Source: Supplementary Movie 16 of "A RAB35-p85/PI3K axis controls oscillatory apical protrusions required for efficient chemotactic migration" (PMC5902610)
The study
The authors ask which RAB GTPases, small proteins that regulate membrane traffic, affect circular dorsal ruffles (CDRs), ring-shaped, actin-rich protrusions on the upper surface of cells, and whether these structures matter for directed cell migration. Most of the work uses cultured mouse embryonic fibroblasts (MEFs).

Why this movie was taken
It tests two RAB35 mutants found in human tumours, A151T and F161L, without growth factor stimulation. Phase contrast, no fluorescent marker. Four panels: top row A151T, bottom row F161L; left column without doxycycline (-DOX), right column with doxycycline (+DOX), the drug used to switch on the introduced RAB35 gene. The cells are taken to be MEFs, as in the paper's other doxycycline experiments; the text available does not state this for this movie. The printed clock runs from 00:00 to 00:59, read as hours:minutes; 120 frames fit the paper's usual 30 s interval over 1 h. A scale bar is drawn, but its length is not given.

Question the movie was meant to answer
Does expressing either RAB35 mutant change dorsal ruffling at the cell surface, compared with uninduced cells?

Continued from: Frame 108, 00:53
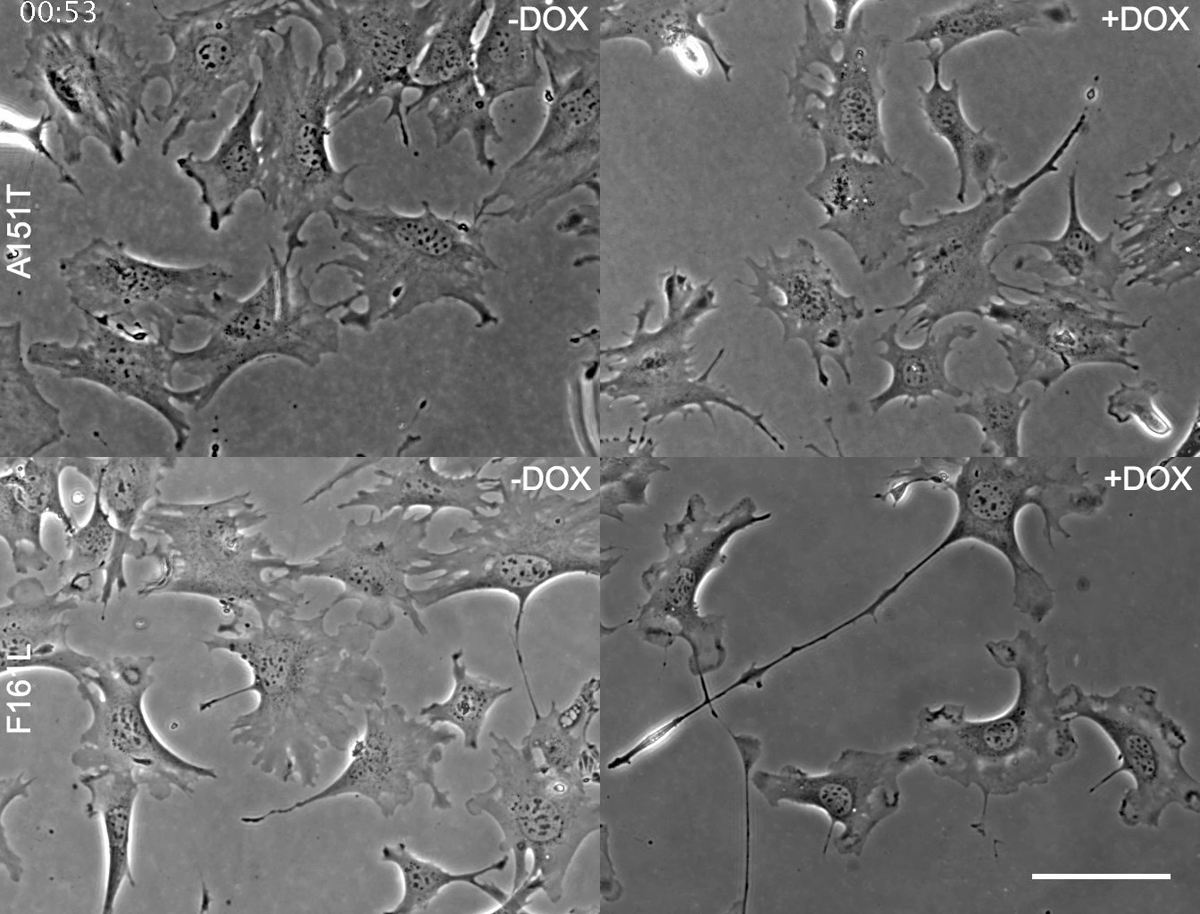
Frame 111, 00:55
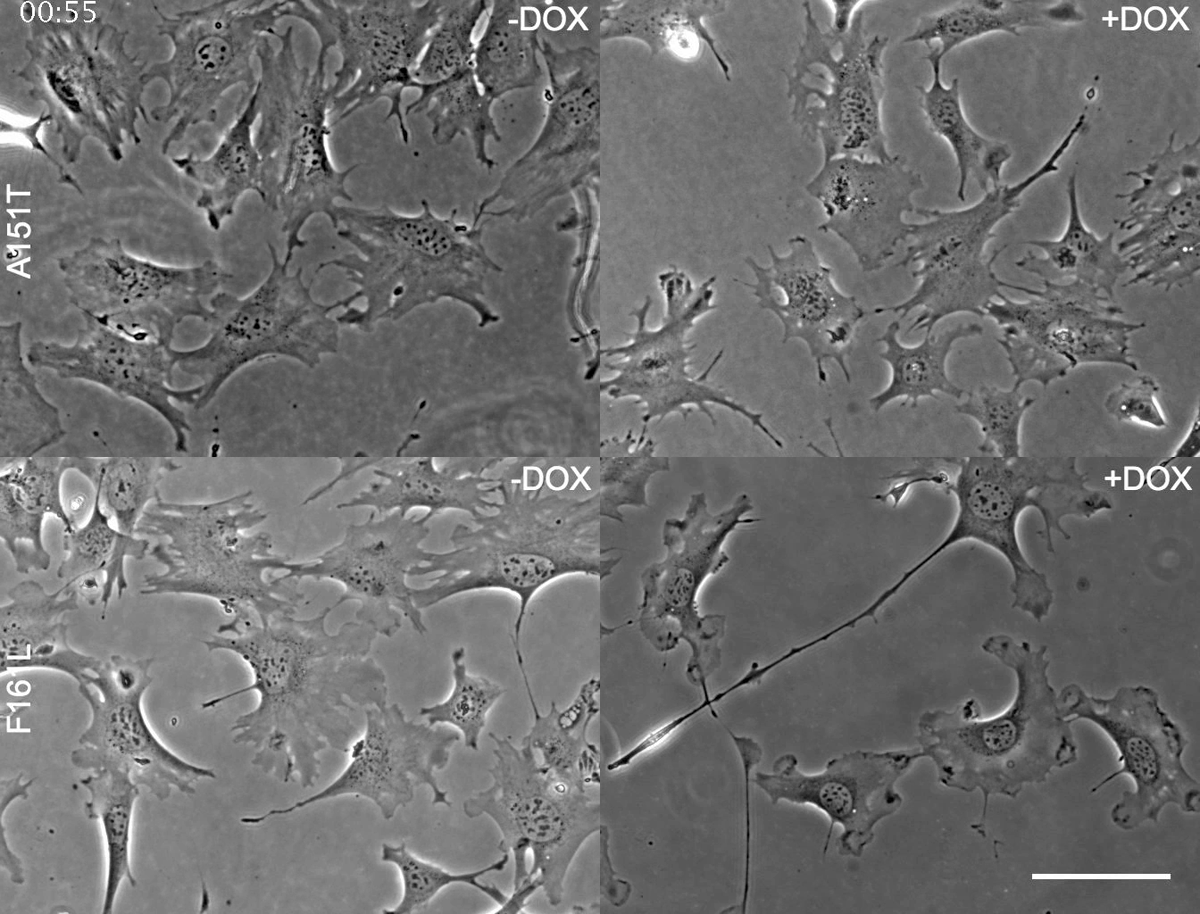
Rings are contracting with and without induction, so neither mutant is needed for closure. At one end of an uninduced F161L cell, a pale loop sharpens into a dark rim with a pale centre by 00:54, then collapses into a dark knot about half a minute later; a second uninduced ring nearby shrinks over the same minute. In induced A151T, the nucleus-wide ring on the tailed cell narrows by about a third and darkens into a clumped patch beside the nucleus. That order fits dorsal ruffles contracting over their cups, though no vesicle shows that any sealed.

Induced F161L cells still ruffle at more sites: the largest cell's curled upper lamella spreads while folds persist on its opposite side, the smallest carries shifting marginal loops, and its neighbour on the far side of the largest cell gains a small curl at its lower margin.

In induced A151T, the spindle-shaped cell's foot widens and raises a dark fold, so its earlier tapering was reversible. The recoiled cell at the upper edge rounds into a bright sphere, consistent with contraction after adhesion loss; mitotic rounding is another possibility. Uninduced A151T cells barely change.

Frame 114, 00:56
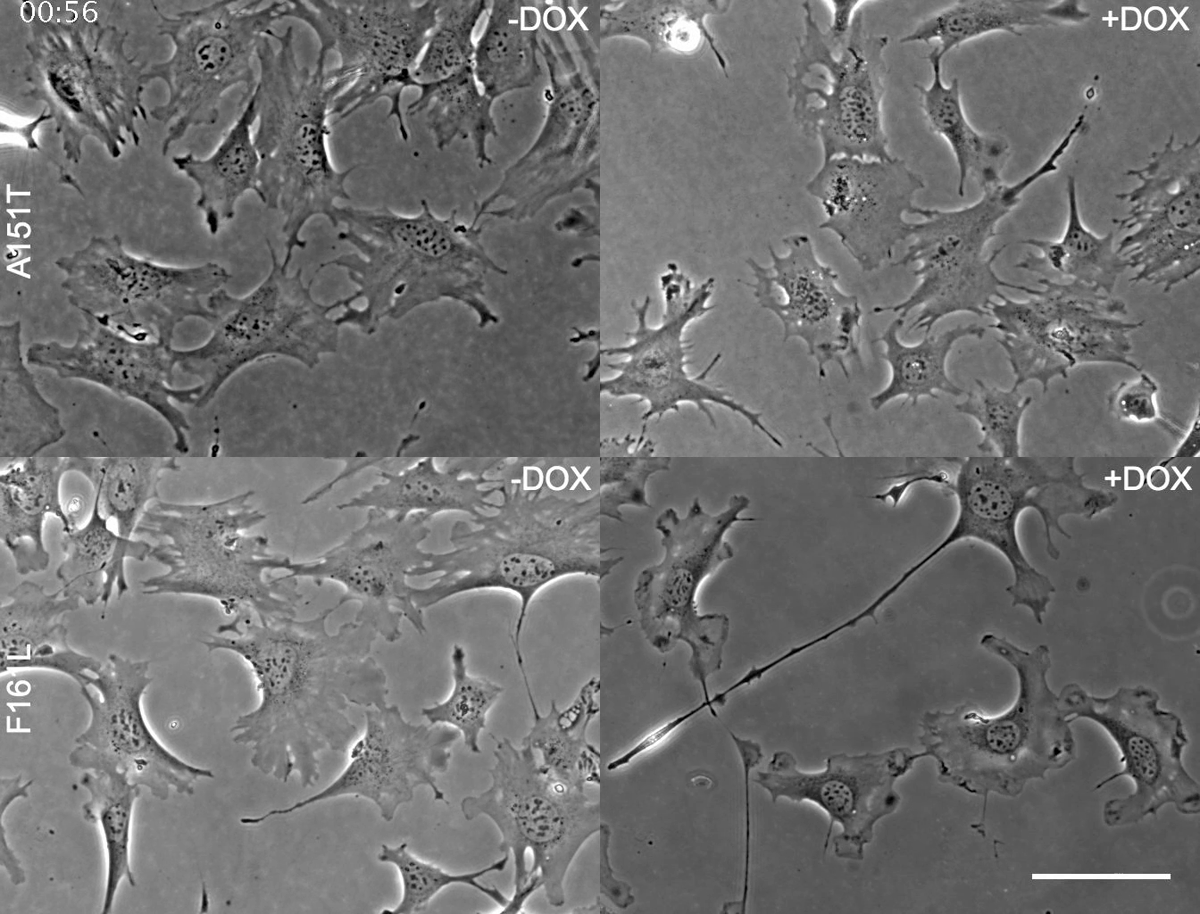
Ruffles in both F161L panels are mostly flattening, while the fastest event is adhesion release without induction. An uninduced F161L cell keeps its thin tail at first, then loses it within about a minute, leaving a smooth concave edge; this fits adhesions giving way under actomyosin tension. Nearby, the knot left by the closing ring disappears and dark lamellar patches fade, so these baseline ruffles are short-lived too. The second ring has become a small pale-centred body, perhaps a vesicle.

In induced A151T, the tailed cell's ring has contracted to a dense, dark knot beside the nucleus with a bright halo, about two to three minutes after it was widest, as expected for a CDR closing inward. A spread cell beside the spindle-shaped one enlarges a dark fold at its lower margin, and the recoiled cell in the lower corner becomes rounder.

In induced F161L, the largest cell's curled upper lamella narrows to a hooked arm, and a small loop on its opposite margin collapses and flattens. The smallest cell's marginal loops also subside into thinner lamella, probably as their actin is disassembled. Uninduced A151T cells hardly change beneath drifting material.

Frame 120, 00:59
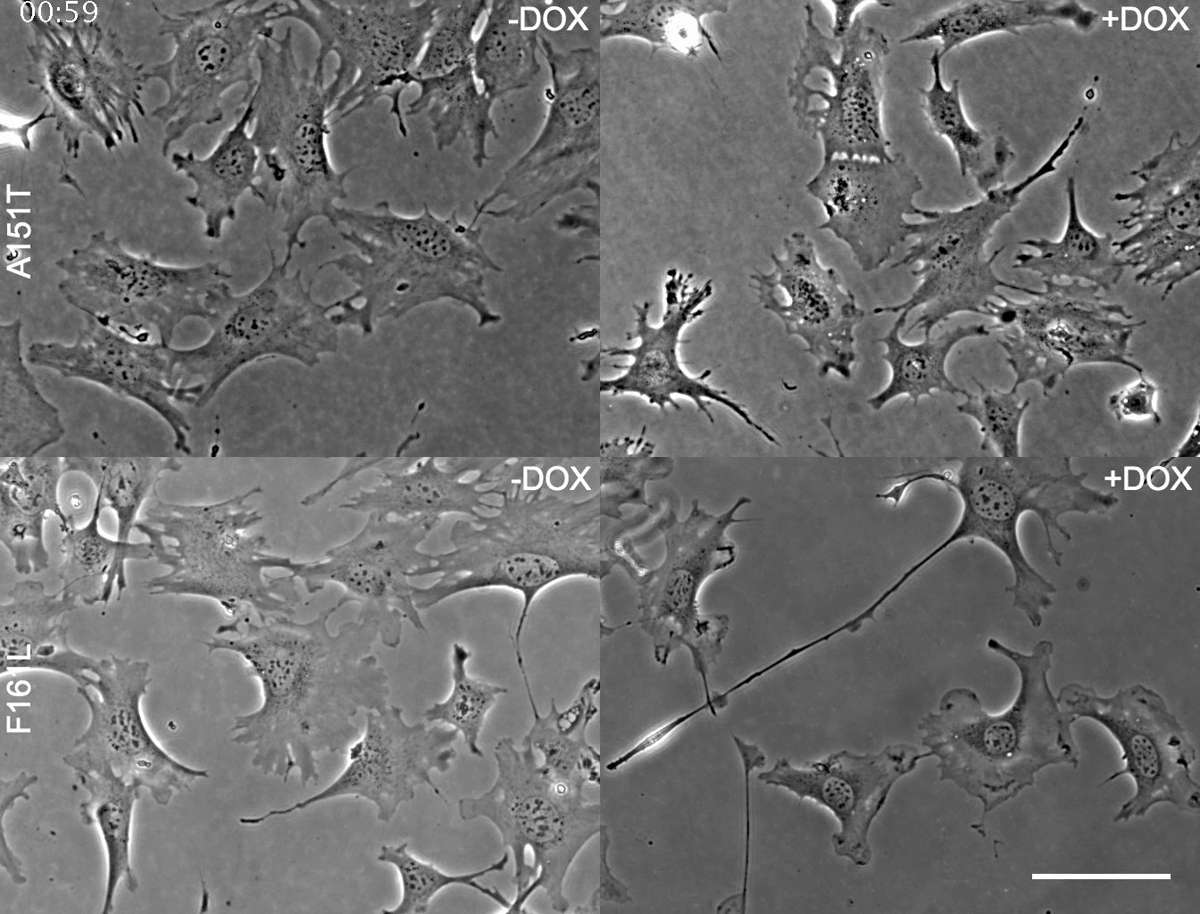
The tailed induced A151T cell finishes its ruffle cycle: the dense knot beside its nucleus loosens into smaller dark fragments by about 00:58. In the isolated cell, actin-driven folding shifts along the margin without a clear ring; its flank fold gathers toward the lower tip, rounds into a compact spot by about 00:58, then opens into a marginal fold within a minute. No new vesicle shows that it sealed. A round dark body reappears at a spread neighbour's edge where similar patches came and went earlier, so it is more likely a recurring fold or swelling than settled debris.

In induced F161L, the largest cell flattens its marginal loop into broad lamella while its hooked arm straightens to a point, and the smallest cell's folded upper edge smooths. The upper-left cell still carries folds on its margin.

Uninduced F161L cells change little, but one uninduced A151T cell gains a dark edge patch, probably a baseline ruffle. Over the hour, both induced panels carried more short-lived dark folds per cell area than their uninduced partners, about sixfold for F161L and fourfold for A151T. Small rings closed in all four panels. Unequal density and one field per condition leave the cause unproven.

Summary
These fibroblasts build thin lamellae and dorsal folds by actin assembly, then dismantle them within minutes. Some folds close into rings or domes that contract and leave phase-bright vesicles, probably macropinosomes. In induced A151T, a dome about a nucleus wide forms, contracts and leaves a bright vesicle at 00:13–00:18, and a nucleus-wide ring on the tailed cell opens at 00:52 and shrinks to a knot by 00:56. Induced F161L cells ruffle repeatedly: a loop opens and crumples at 00:12–00:15, another closes at 00:22–00:25 and leaves bright dots, and the largest lamella folds, flattens and refolds at 00:19–00:24. Uninduced cells also close rings. One F161L cell does so beside its nucleus near 00:03, 00:15, 00:34 and 00:45, and A151T cells do so near 00:05, 00:15 and 00:50. Adhesions sometimes seem to yield to actomyosin tension: uninduced F161L cells lose tails near 00:07 and 00:56, an induced A151T cell loses a process at 00:21, and the same cell, by then narrow, recoils at 00:52 and becomes a bright sphere.

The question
The movie answers partly. Short-lived dark folds cover about six times more of the cell area in induced than in uninduced F161L, and about four times more in A151T. The same measure rises about fivefold with wild-type RAB35 in a companion movie of the study, where the ruffles look of similar size, so these small rings are probably what the study counts as CDRs. Rings in both uninduced panels show that induction is not required for a ring to form; the contrast lies in how often and how widely cells fold. Induced F161L cells are sparser and have more free edge, the measure does not separate rings from marginal folds, each condition is one field, and no doxycycline-only control is shown. The evidence favours more ruffling with either mutant, most with F161L, but leaves cause and exact size unproven.

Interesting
1. Induced F161L margins alternate between folding and flat spreading at the same sites (largest cell, 00:19–00:24). One local pool of Rac and PI3K signalling may feed both. I am confident of the alternation, not of the mechanism. Image actin with a PIP3 reporter, then inhibit PI3K or Rac.

2. Phase-bright dots lie around the largest induced F161L cell's nucleus at 00:40, and fewer are evident at 00:51. They may be macropinosomes that shrink or fuse during maturation; focus could also change their visibility. Confidence is low to moderate. Pulse with fluorescent dextran and follow single vesicles with an endosomal marker.

3. One uninduced F161L cell raises four rings at nearly the same spot beside its nucleus, 10–20 minutes apart, each closing within about two to three minutes. A fixed site, such as a local store of recycled membrane or receptors, may become excitable again after each closure. I am confident of the recurrence, from one cell, not of the cause; leaky expression is possible. Image actin with a recycling-endosome marker, and test whether the interval shortens as RAB35 rises.

